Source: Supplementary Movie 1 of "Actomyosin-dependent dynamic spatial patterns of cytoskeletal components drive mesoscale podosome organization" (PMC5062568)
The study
The authors use live fluorescence imaging and image analysis to study podosomes in immature human dendritic cells grown from blood monocytes. Podosomes are small adhesive structures on the underside of the cell, each with a dense F-actin core surrounded by a ring of adaptor proteins such as vinculin and talin; many of them sit together in clusters.

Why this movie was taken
It is part of the basic, long-term description of untreated cells on flat glass. Cells express LifeAct, a fluorescent probe that binds F-actin, shown in grey; brighter means more F-actin. The caption says LifeAct-RFP, but the main text and methods say LifeAct-GFP. Two example cells are shown side by side, each with its own h:m clock; the right-hand example is no longer shown in the last frame. Epi-fluorescence microscope, 37 °C, one frame every 3 min, 00:00 to 06:45 on the left-hand clock. Scale bars 10 µm.

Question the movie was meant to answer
What do podosomes and their clusters do over several hours in cells left on plain glass, and how does this relate to what the cell does?

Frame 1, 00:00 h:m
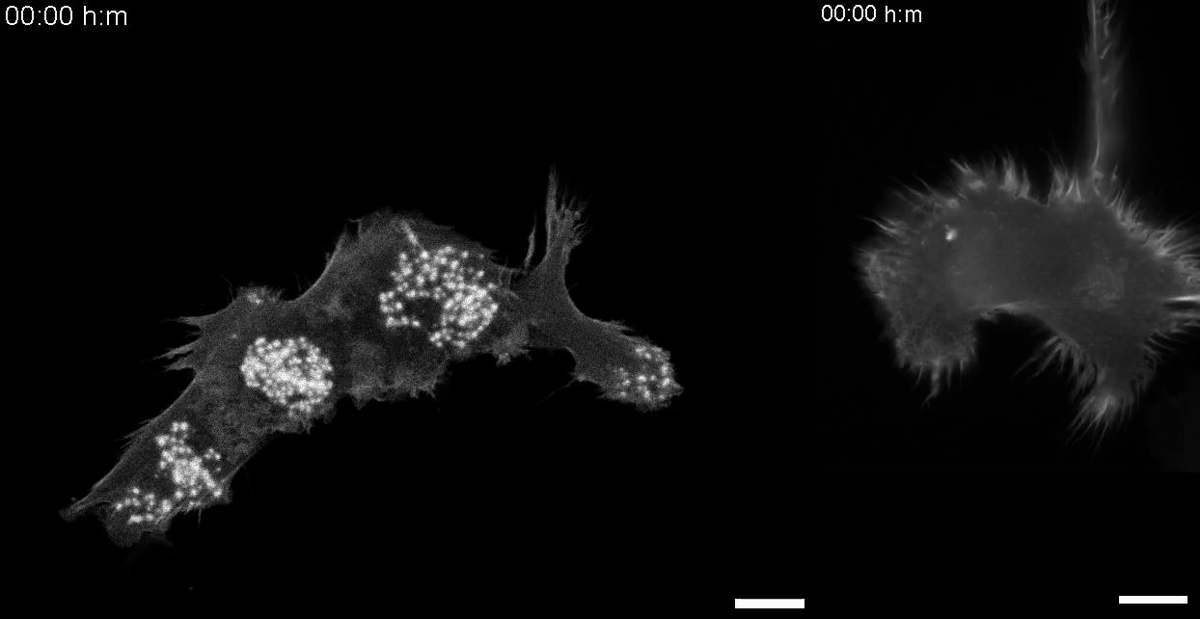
Immature dendritic cells patrol tissue and sample antigen, and they grip and probe the surface beneath them with podosomes. In each podosome, Arp2/3-driven actin polymerization is known to build a dense core that pushes on the membrane, while actomyosin filaments link it to the surrounding vinculin and talin ring and to neighbouring cores. Individual cores usually turn over within minutes, so a cluster can outlast its members or move by adding cores on one side and losing them on the other. Filming for hours tests whether clusters persist, shift or dissolve, and whether this tracks spreading and migration.

The two cells begin in different states. The left cell, stretched over roughly 90 µm, has split its podosomes among several clusters: a compact one in the body, a looser one with a core-free gap, a scattered group toward one end and a smaller one at the tip of the opposite arm. Its adhesion is therefore spread over several sites, with no single obvious front. The right cell has almost no podosomes; its F-actin lies mainly in filopodia-like spikes or retraction fibres around the edge, plus one small bright spot that could be a few cores or another actin patch. Whether it has lost podosomes or not yet built them cannot be told from one frame.

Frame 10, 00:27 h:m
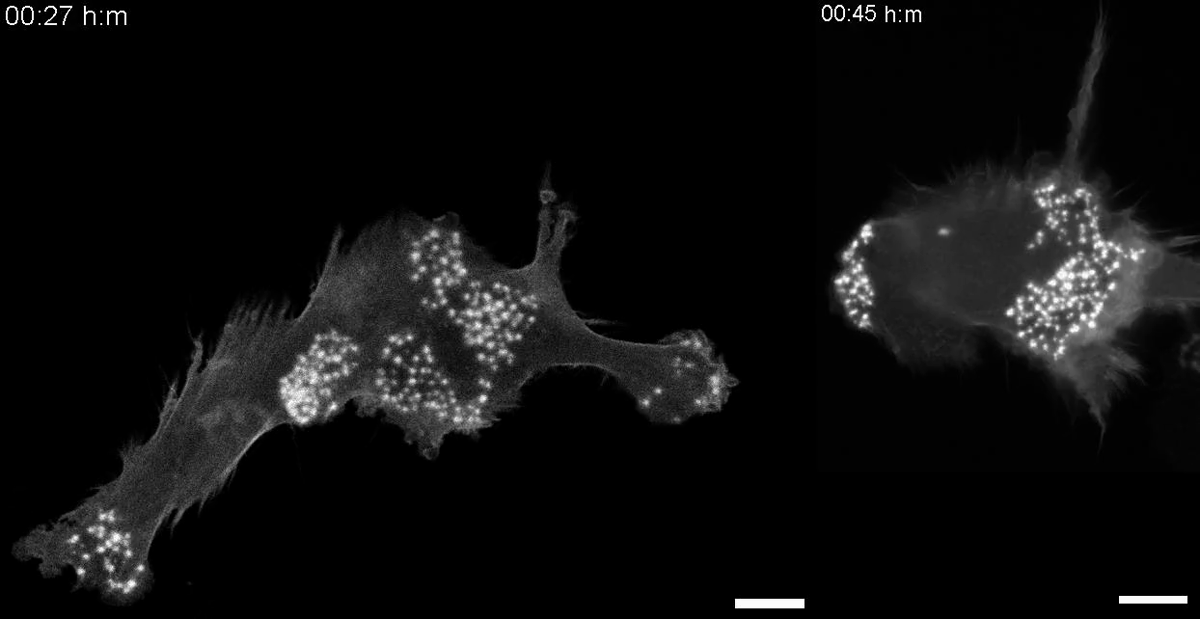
The right cell shows it can assemble podosomes quickly and in groups. Within its first 5 min, cores crowd one edge, and a few also appear in the neighbouring lobe but are gone by 00:15, so not every start succeeds. By 00:25 on its clock one compact group has appeared in the previously empty opposite half, beside shifting, curved F-actin patches; dozens of cores follow by 00:30, and by 00:45 that cluster has enlarged and opened into lobes. Such collective onset suggests a regional signal that switches on Arp2/3 nucleation, probably through Cdc42 and WASP; the patches may be ruffles or actin waves. The small original spot barely changes, so it did not seed these clusters. Edge spikes thin out meanwhile, perhaps as actin or adhesion is redistributed.

The left cell remodels existing clusters. Near one end, a group separates into two: the inner one shrinks and disappears by 00:27, while the outer one remains as that tip extends. The large body cluster spreads toward a protruding margin and becomes lobed. Podosomes also persist in the advancing opposite arm, consistent with local assembly supporting new contacts, though timing alone cannot show cause.

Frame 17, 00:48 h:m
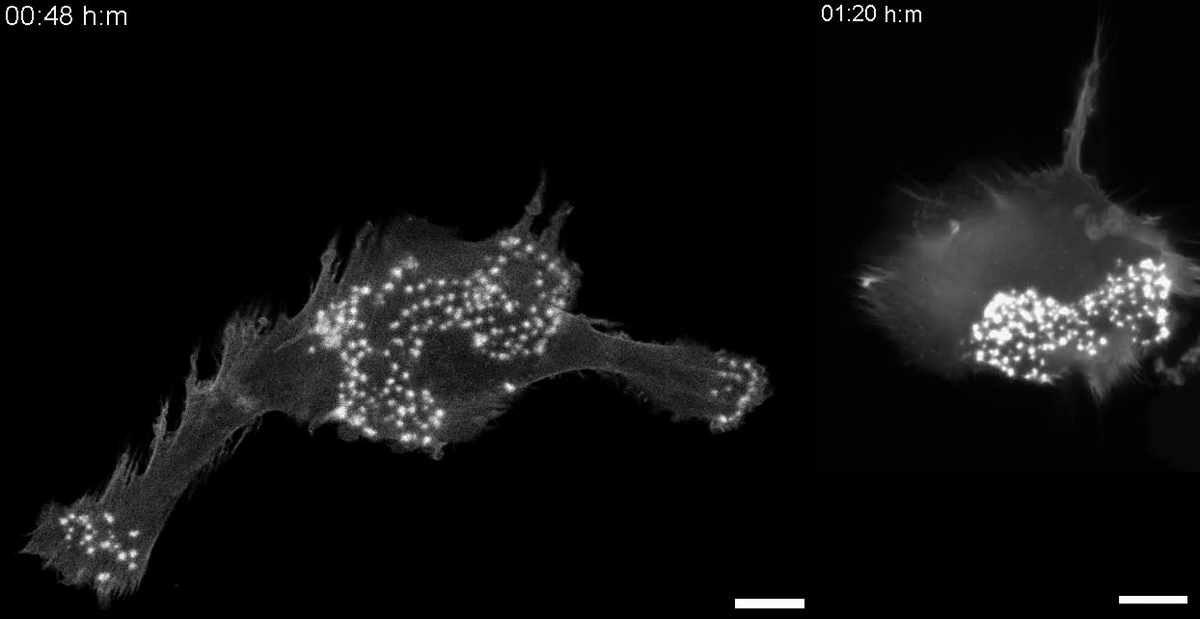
The right cell now concentrates its podosomes at one site. Between 00:45 and 01:00 on its clock, the cluster at the far edge narrows to a rim and vanishes, while the lobe near the long process splits off, rounds up and dissolves. The main cluster survives and enlarges, with its cores still spaced about 1.9 µm apart, so total podosome area stays near 130-140 µm²; the cell moves podosomes between sites rather than losing them. The far edge pulls back and grows spikes as its podosomes go, but the frames do not separate adhesion loss from contraction as the trigger. A few cores that reappear there by 01:10 fail to build a cluster, so local signalling or F-actin supply is probably limiting; competition for shared components is one possibility.

The left cell instead joins its body clusters. The compact group loosens and merges with its neighbour by about 00:36, then links to the upper group, leaving a winding band around core-free areas by 00:48. Core turnover at cluster borders probably drives this. Both end clusters persist, and the one in the slender arm stays at the tip as it advances.

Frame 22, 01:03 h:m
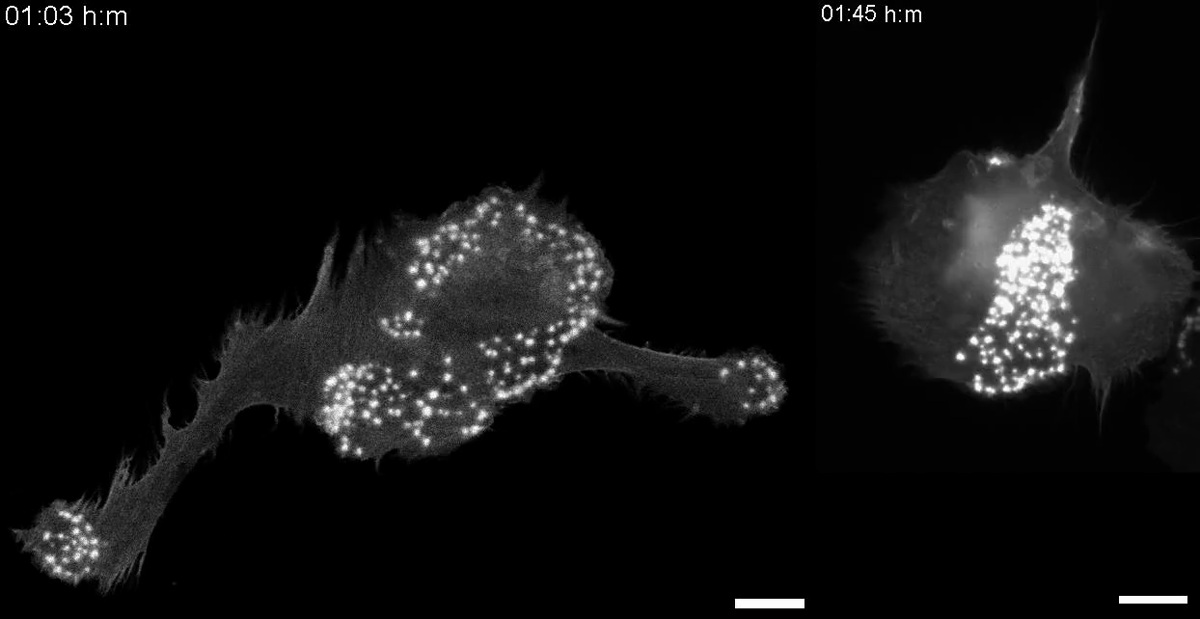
Both cells now move podosome zones over many micrometres within minutes, probably by biased turnover: cores form along one border and dissolve along the other. In other work, dendritic-cell cores last only about 3 min (PMC4179490), so most are probably replaced from one frame to the next. In the left cell, the linking band breaks by 00:51, and the group near the slender arm opens into a ring whose core-free centre grows to about 16 µm by 01:03. The body margin there bulges outward. An outward-travelling zone of Arp2/3 activity, with core loss behind it, would explain this, though individual cores may also slide. The ring breaks on its inner side as its outer arc joins the lower cluster, while the group facing the long arm disappears. The cluster at that arm's end tightens into a rounded tip as the arm thins.

The right cell's cluster splits by 01:30. Its lateral half dissolves by about 01:40, while the other half extends inward toward the process base. The abandoned margin stays largely spread, and the opposite edge smooths without podosomes, so podosome loss need not cause retraction.

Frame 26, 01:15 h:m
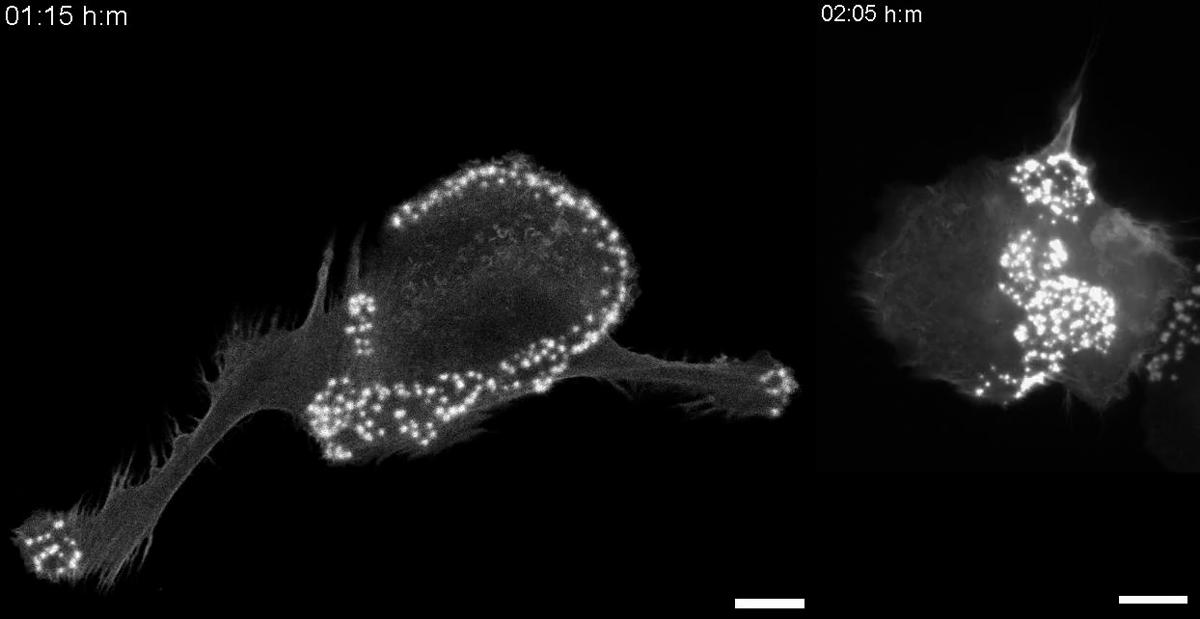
The left cell drives its podosome ring outward until it lines the advancing body margin. The broad arc thins to little more than a single row of cores, the core-free centre reaches about 25-30 µm, and the margin bulges a few micrometres further and rounds up. Cores behind the front are evidently lost, supporting the travelling-zone idea, although 3-min sampling cannot exclude sliding. The row probably anchors new membrane just behind the protruding edge. Faint F-actin patches remain in the vacated centre, perhaps residual or abortive assembly. Both arm-tip clusters persist, but the slender arm's loses cores.

The right cell's cluster loses cores at its lower end by 01:50, then extends to the process base, where a group separates by 02:05 and begins to hollow. Meanwhile a dense lobe pushes several micrometres toward the lateral side. It does not yet reach the patch vacated by 01:40, which is still core-free 25 min later. Local inhibition there, or distance from an active cluster border, may delay reassembly.

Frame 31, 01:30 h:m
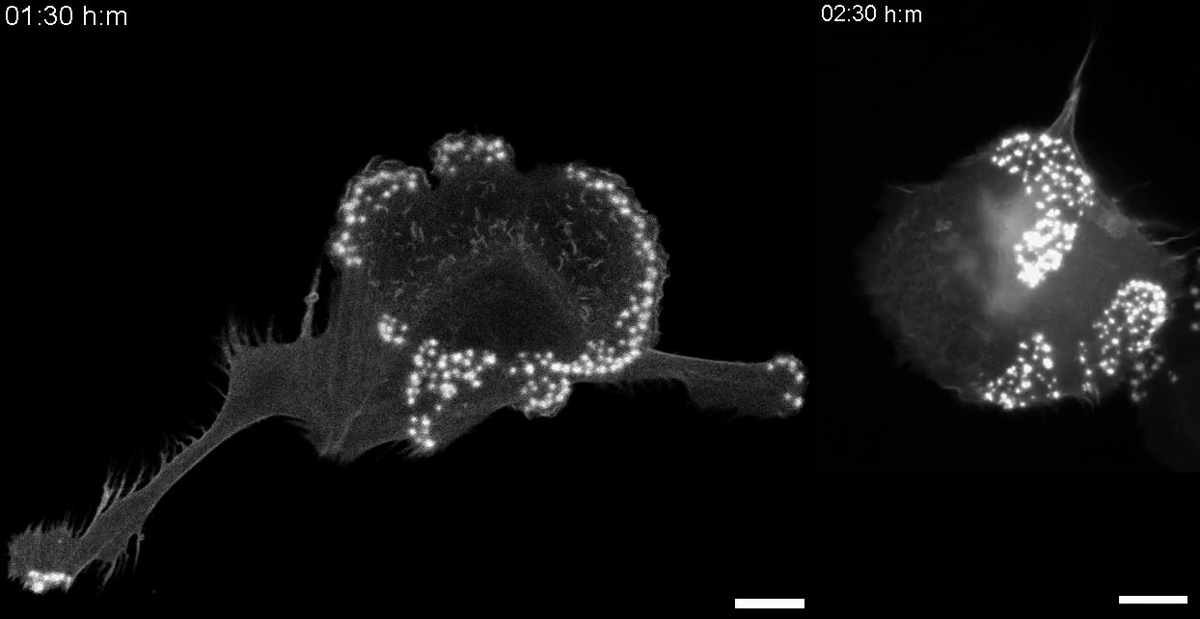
The left cell now pushes its body margin out in separate lobes, each backed by podosomes. The marginal arc breaks first at 01:18 and again by 01:24. Its three segments each line a lobe that advances by several micrometres, while core-poor stretches between them lag as notches. This strengthens the spatial link between podosomes and protrusion, although shared upstream signalling could drive both. Near the long arm's base, the lower cluster dissolves and straight F-actin bundles become visible, perhaps reflecting a shift toward contractile, stress-fibre-like organization. Both arm-tip clusters hollow, then keep cores mainly at one edge. The central F-actin patches now resolve as short curved structures, so membrane folds or ruffles seem likelier than residual podosomes.

The right cell's middle group is almost gone by 02:15, but the process-base cluster extends into that area by 02:30, so this membrane regains competence within about 15 min, as expected if assembly is excitable with only brief local inhibition. Its lower cluster spreads laterally, refills about a third of the patch emptied by 01:40 only after some 45 min, and splits in two. Recovery time therefore varies by place.

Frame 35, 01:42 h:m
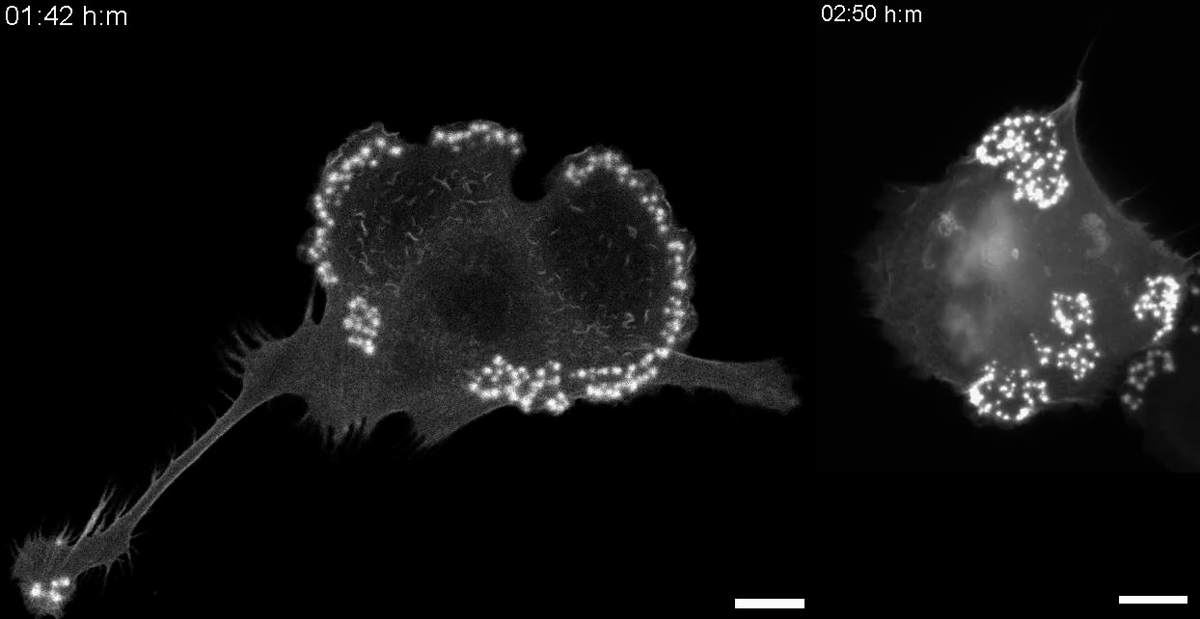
The left cell withdraws podosomes from its slender arm while its body lobes keep advancing. The arm's tip has only one or two cores by 01:36 and none by 01:42; it loses its rounded outline but barely retracts, so other contacts probably still hold it. The flanking lobes advance about 4-5 µm behind their podosome rows, while the core-free notch between two of them deepens into a cleft, consistent with local protrusion and restraint. The lower band breaks, isolating a small rosette near the long arm's base, and the vacated lower margin becomes scalloped and spiky.

In the right cell, the middle cluster opens into a ring by 02:35, shrinks to a few cores by 02:40 and is gone by 02:45. Meanwhile, a dense cluster fills the gap between the lower groups by 02:40, spreads inward, then fragments by 02:50. Such brief expansion and collapse fits excitable assembly with delayed inhibition. The process-base cluster persists, so cluster lifetime varies by region.

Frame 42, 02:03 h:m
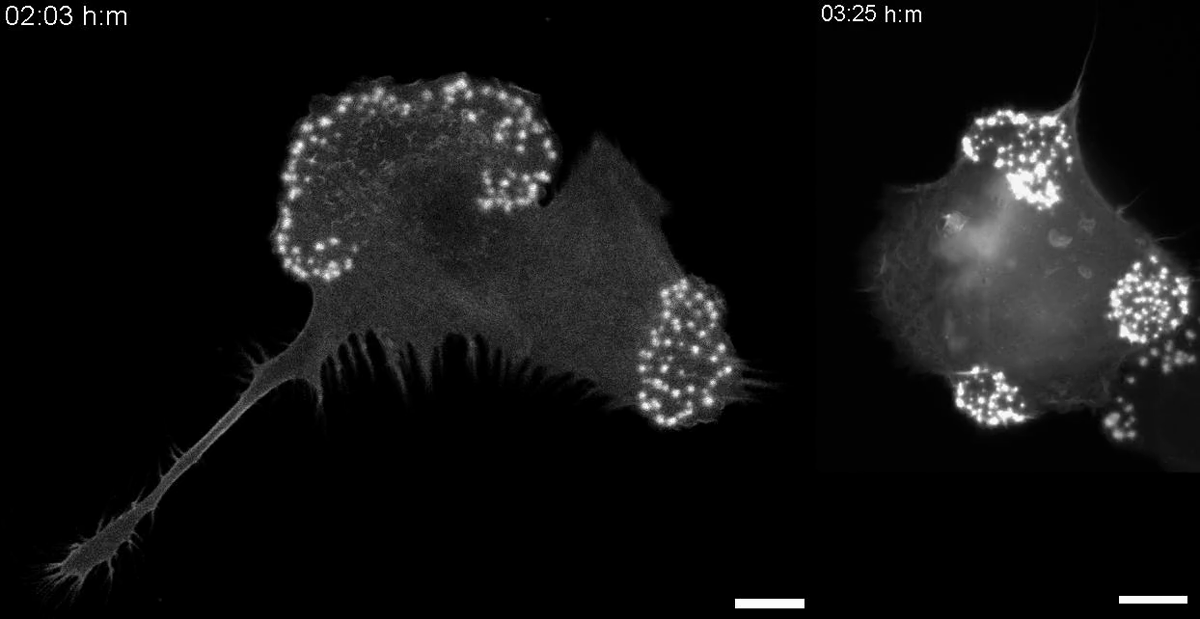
The left cell consolidates its podosomes at two opposite ends. The rosette near the long arm goes first. By 01:54 the long-arm tip has lost all its cores and narrowed to a spiky end, and the lower band thins and clears by 01:57. The lower margin then pulls inward between probable retraction fibres. The arc along the lateral lobe breaks: its upper part shrinks from 01:54 and is gone by 02:03, leaving a pointed, straight-edged lobe, as if tension now shapes it. The other part gathers into a dense cluster at the slender arm's base, where the margin bulges as the arm shortens. Meanwhile, the remaining lobes join behind one continuous arc that curls inward beside the narrowing cleft. Two dominant ends could reflect competition for F-actin or its regulators, or separate local signals.

In the right cell, the lower cluster expands inward until 03:10, splits, and its inner part vanishes by 03:25. The lateral cluster enlarges meanwhile, while the process-base cluster persists.

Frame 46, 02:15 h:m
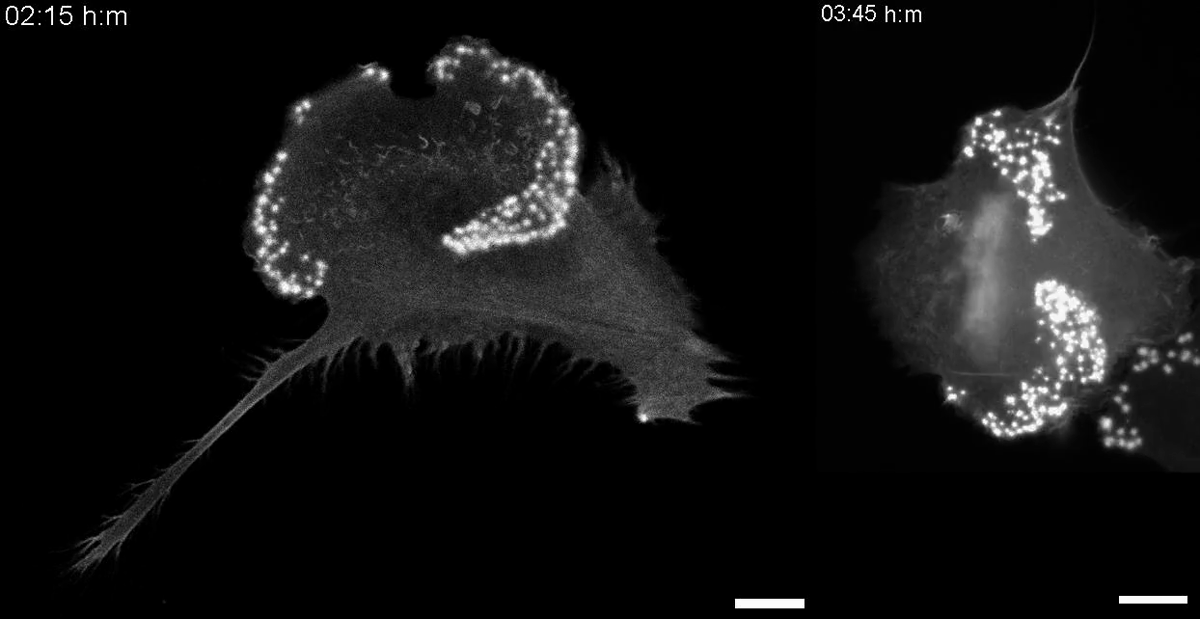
The left cell gives up its podosomes at one end and keeps them along the opposite, broad margin, making it more polarized. The cluster at the slender arm's base hollows by 02:06, breaks into a peripheral remnant by 02:09 and is down to about one core by 02:15. As it dissolves, F-actin bundles sharpen toward that corner, whose rounded margin becomes narrow and spiky, consistent with a shift toward contractile tension. At the opposite end, the marginal arc splits around a deepening notch. Its dense inner end extends into the body, and the lobe advances over the former cleft, so podosomes do not only track the outer edge.

The right cell shows a similar exchange: its lateral cluster opens by 03:30 and is nearly gone by 03:40, while the lower cluster hollows into a crescent whose bright inner front advances about 13 µm in 20 min. Gain at one site alongside loss at another fits competition for shared actin regulators, but independent excitable cycles could coincide.

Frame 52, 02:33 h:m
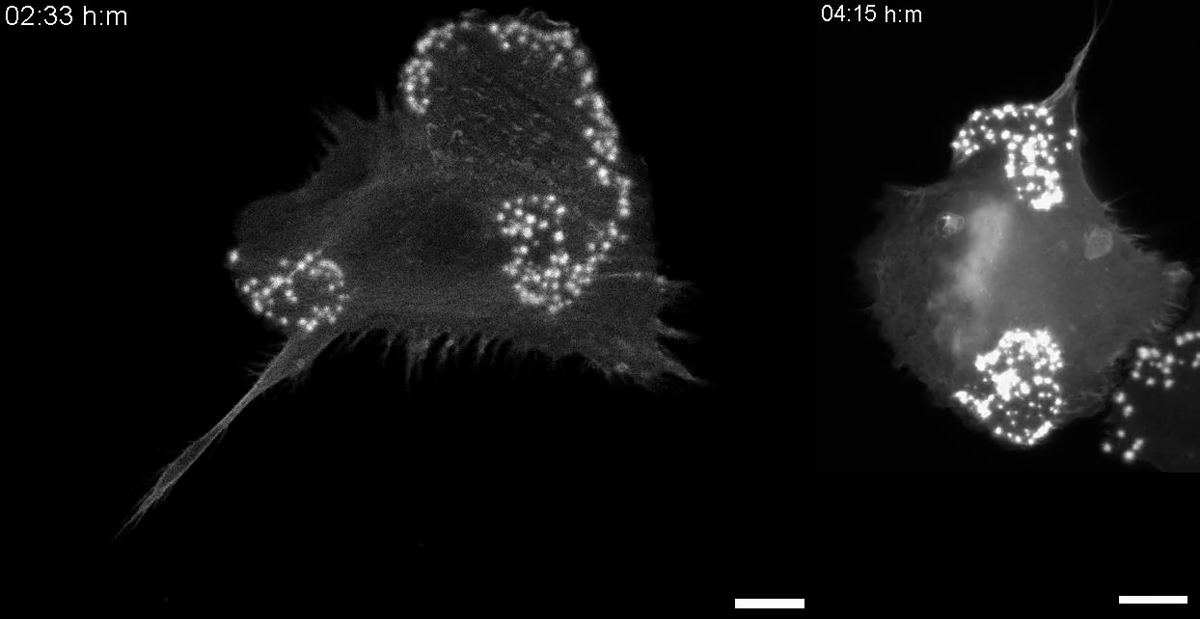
The left cell sheds podosomes from the middle of its leading margin, leaving two separate zones. The small groups beside the notch are gone by 02:27, and that margin pulls back into spikes. Next to the long arm, the marginal row curls inward and becomes a rosette by 02:33, while the arm shortens by about 8 µm. The other zone backs a lobe that advances about 4-7 µm; its dense inner end loses its innermost cores and hollows. The curved F-actin structures disappear behind the lost groups but persist within this lobe, perhaps because the same local signal also drives ruffling.

In the right cell, the inner front detaches by 03:55, condenses into bright clumps near the cell centre, then vanishes between 04:05 and 04:10. This suggests abrupt collective disassembly, perhaps after activators are exhausted. The process-base cluster repeatedly withdraws and regrows its inward extension, supporting excitable cycling around a stable site, while the lower cluster enlarges and hollows again.

